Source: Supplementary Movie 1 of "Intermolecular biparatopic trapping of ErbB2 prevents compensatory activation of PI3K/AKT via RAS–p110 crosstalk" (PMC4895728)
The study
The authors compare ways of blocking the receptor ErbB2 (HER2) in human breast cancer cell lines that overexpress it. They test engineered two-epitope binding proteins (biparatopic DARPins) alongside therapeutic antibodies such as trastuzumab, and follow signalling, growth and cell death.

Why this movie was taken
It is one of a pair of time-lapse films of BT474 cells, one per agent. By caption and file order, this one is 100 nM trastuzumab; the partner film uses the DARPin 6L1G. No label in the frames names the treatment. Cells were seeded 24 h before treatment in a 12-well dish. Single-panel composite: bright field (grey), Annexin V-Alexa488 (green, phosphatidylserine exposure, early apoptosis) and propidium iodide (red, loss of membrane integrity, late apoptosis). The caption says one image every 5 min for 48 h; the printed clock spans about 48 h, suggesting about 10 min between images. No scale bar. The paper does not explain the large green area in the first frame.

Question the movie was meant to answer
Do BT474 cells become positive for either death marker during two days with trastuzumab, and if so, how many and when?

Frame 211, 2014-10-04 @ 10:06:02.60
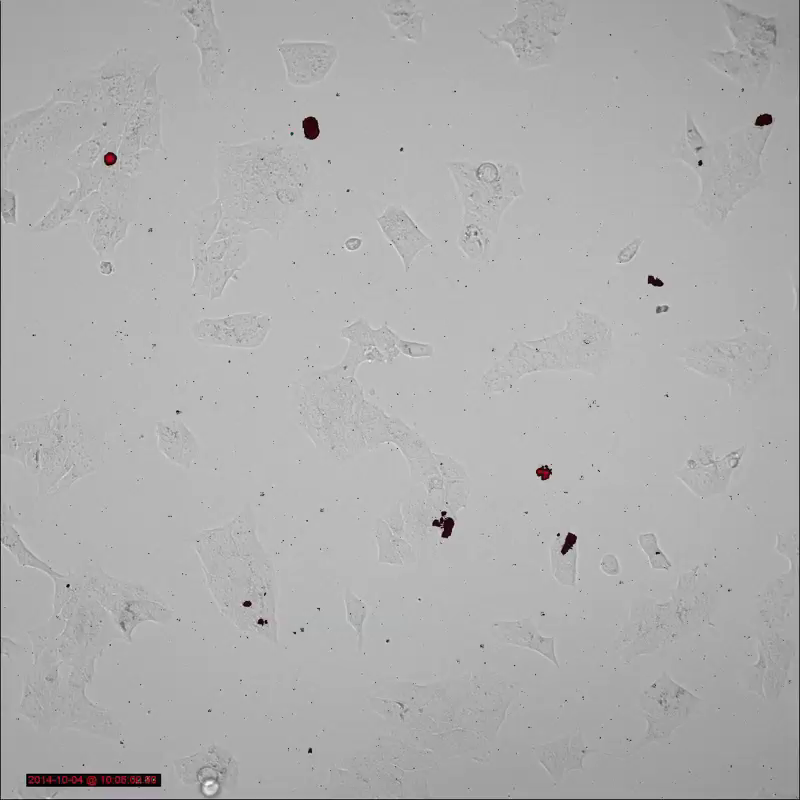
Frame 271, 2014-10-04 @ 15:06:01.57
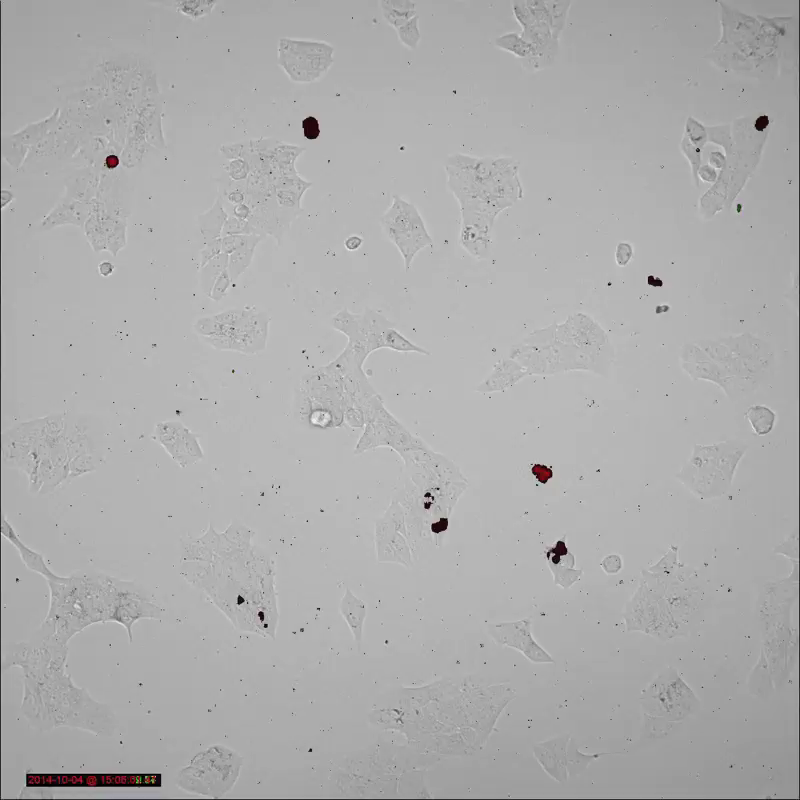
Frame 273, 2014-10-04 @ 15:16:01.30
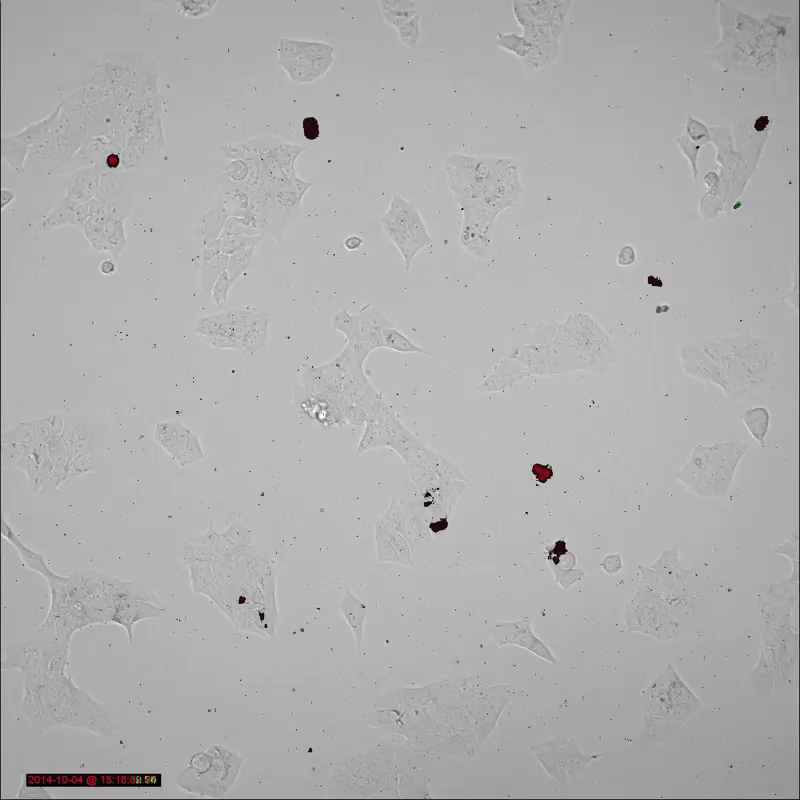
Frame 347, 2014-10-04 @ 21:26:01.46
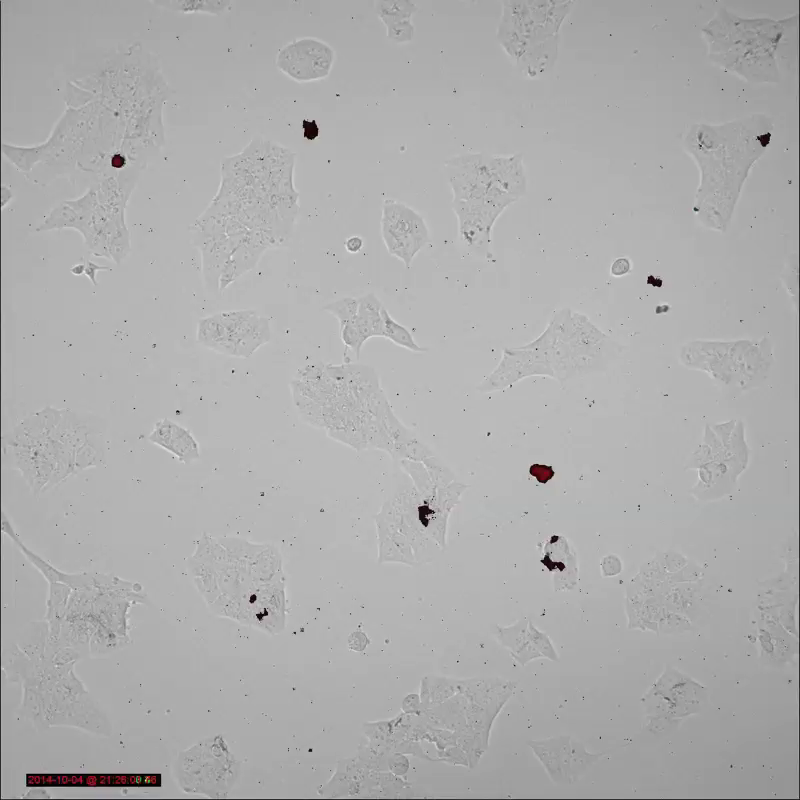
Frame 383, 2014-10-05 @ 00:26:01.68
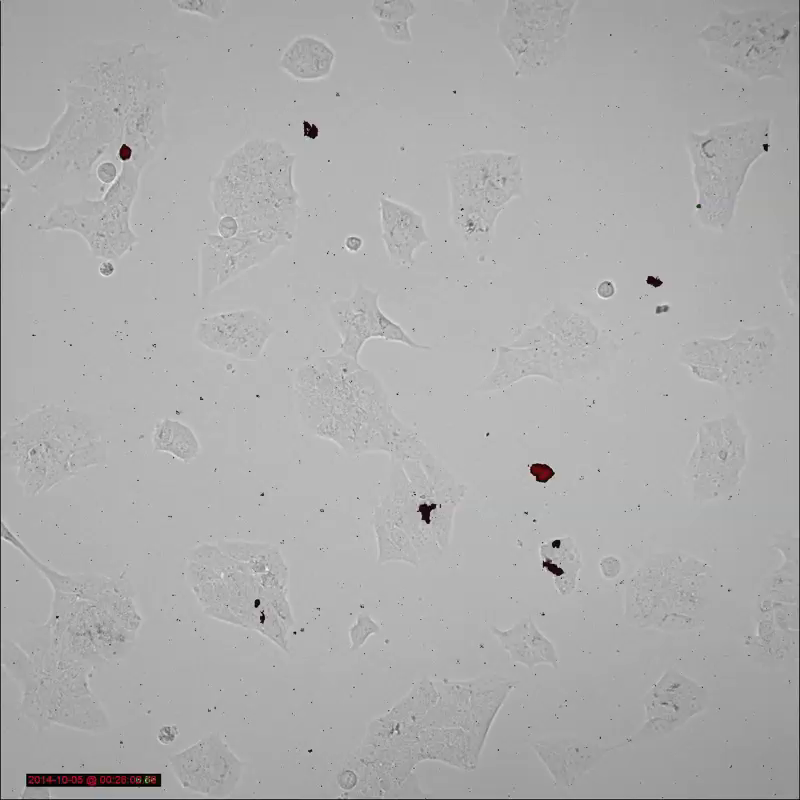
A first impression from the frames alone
A lone living-looking cell carries corpse fragments at its edges, then their propidium iodide signal fades. Seen: the compact dead body breaks up next to a small spread cell. By about frames 265-314 its propidium iodide-positive fragments sit at opposite ends of that cell's smooth outline. They stay there for many hours, then mostly disappear between about frames 529 and 562. The cell outline remains, now coarsely granular with one dark bar. Established: epithelial and carcinoma cells can act as non-professional phagocytes, and digestion of DNA in acidified phagosomes removes dye signal. Inference: one BT474 cell may have engulfed and degraded a neighbour's remains while under ErbB2 blockade. Because the cell is isolated, the case is cleaner than in the islands. Surface dragging followed by loss of the fragments, or a dying host cell, would also fit.

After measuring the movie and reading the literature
Cells carry dead neighbours' debris; dye also fades outside
A living breast cancer cell (or two touching cells) carries dye-marked pieces of a dead cell for two days, but because the dye also fades in two dead bodies lying free of cells, the fading does not show that the cell digested anything.

Internalisation, phagosome acidity and dependence on trastuzumab cannot be tested here: there is one widefield plane, no membrane or pH label and no untreated film.

A dead cell stained with propidium iodide (PI) was said to break up beside a lone living cell, ride at its edges and lose its dye, perhaps by being eaten and digested.

The break-up is real. The corpse is one cluster until about frame 265; the host then contracts, and separate pieces are clear by frames 269-281. Every fragment centre stays 4-11 px inside an approximate outline from frame 400, and none is seen to slide off. The host keeps its area, with no marker over its body.

Two details change. The corpse overlay the host already at frame 5. "Lone cell" is uncertain, because dividing lines and two lobes suggest that two cells may hold the corpse.

The dark bar is a grey bright-field rod; a similar, thicker particle lies free elsewhere, so I infer debris. Between frames 540 and 558 it turns and its depth inside the outline doubles, from 6-7 to 14-15 px, under four outline masks. That fits uptake, or a cell spreading over it.

Fading needs no host: 2 of 2 old corpses lying free lose displayed PI. One passes half at frame 543, against 536 for the target; the other passes half at frame 377 and ends at zero, 13-28 px from any cell during its fade. The second had a cell close to it earlier, so past contact is not excluded.

Some measurements point the other way. Carried bodies end at 0-18% (4 of 4), one free corpse only at 42%, so hosts may add to the loss; the numbers are too small to say. A corpse positive from about frame 207 keeps its summed signal but loses peak red, 137 to 99, so some bleaching or spreading is possible. In the 6L1G film 0 of 17 long tracks faded out, and a fragment carried by an island kept its signal.

The source paper does not mention the event in its text, Fig. 2 or Supplementary Fig. 2. Breast cancer lines MCF-7 and MDA-MB-231 are already known to engulf dead cells of their own kind (PMC9818278); only the BT474/trastuzumab setting would be new.

I rate internalisation of some material about even and digestion as the main cause of the fade about 25%. The lesson is a caution: in this film, vanishing PI signal is not by itself evidence of clearance.

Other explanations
1. Engulfment with phagosomal digestion as the main cause of the target's fade. For: 4 of 4 carried bodies fall to 0-18%, free C only to 42%; the rod moves deeper; granular host. Against: free A fades completely and earlier than the target; free C reaches half at nearly the same frame. About 25%.

2. Carried on or under the surface, never internalised. For: the pieces lie near the rim for about 20 h. Against: no shedding seen; the rod ends 14-15 px inside the outline with four masks, though a cell spreading over it would look the same. About 45-50%.

3. Two cells holding the corpse between them. For: dividing lines and two lobes. About 45%; compatible with the best explanation.

4. Dying host. Against: outline and motility persist and no marker covers the host body. Under 5%.

5. Drift, focus or uniform field dimming as the sole cause. Against: fixed debris holds position within 1 px over frames 61-579, and the late corpse keeps red near 100 at the end. Exposure-related bleaching as a contributor is not excluded. Under 10% as sole cause.

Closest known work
Nearest, PMC9818278 (opened): MCF-7 and MDA-MB-231 breast cancer cells completely engulf heat-killed cells of their own line. Same: breast carcinoma cells and homotypic corpses. Differs: other lines, no ErbB2 agent, staining rather than days of filming. Left as new: only the BT474/trastuzumab setting, and there internalisation is unproven.

PMC6695441 (opened): 21 normal tissue lines take up homotypic necrotic cells. Same kind of event, normal cells.

PMC7864402 (opened): dead-cell uptake rises through the cell cycle; one HEK293 corpse is described as probably already being degraded. Normal-tissue lines.

PMC10095369 (abstract only): homotypic entosis in breast tumours, examined against HER2; living cells entering, unlike here.

Two searches for PI decay in long imaging of dead mammalian cells gave no direct match.

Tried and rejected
The first PI-area run used wrong control coordinates and was discarded; repeated with corrected regions. Summed fluorescence was not treated as true intensity because the display is thresholded. Looked for fragments leaving the cell: none seen. My earlier statement that corpse A was 10-28 px from cells rested on six frames; denser sampling found closer approaches before the fade, so the claim is narrowed. Rod depth was retested with four masks and held. No fading counterpart was found in the partner film, so the free-corpse result rests on this movie alone.

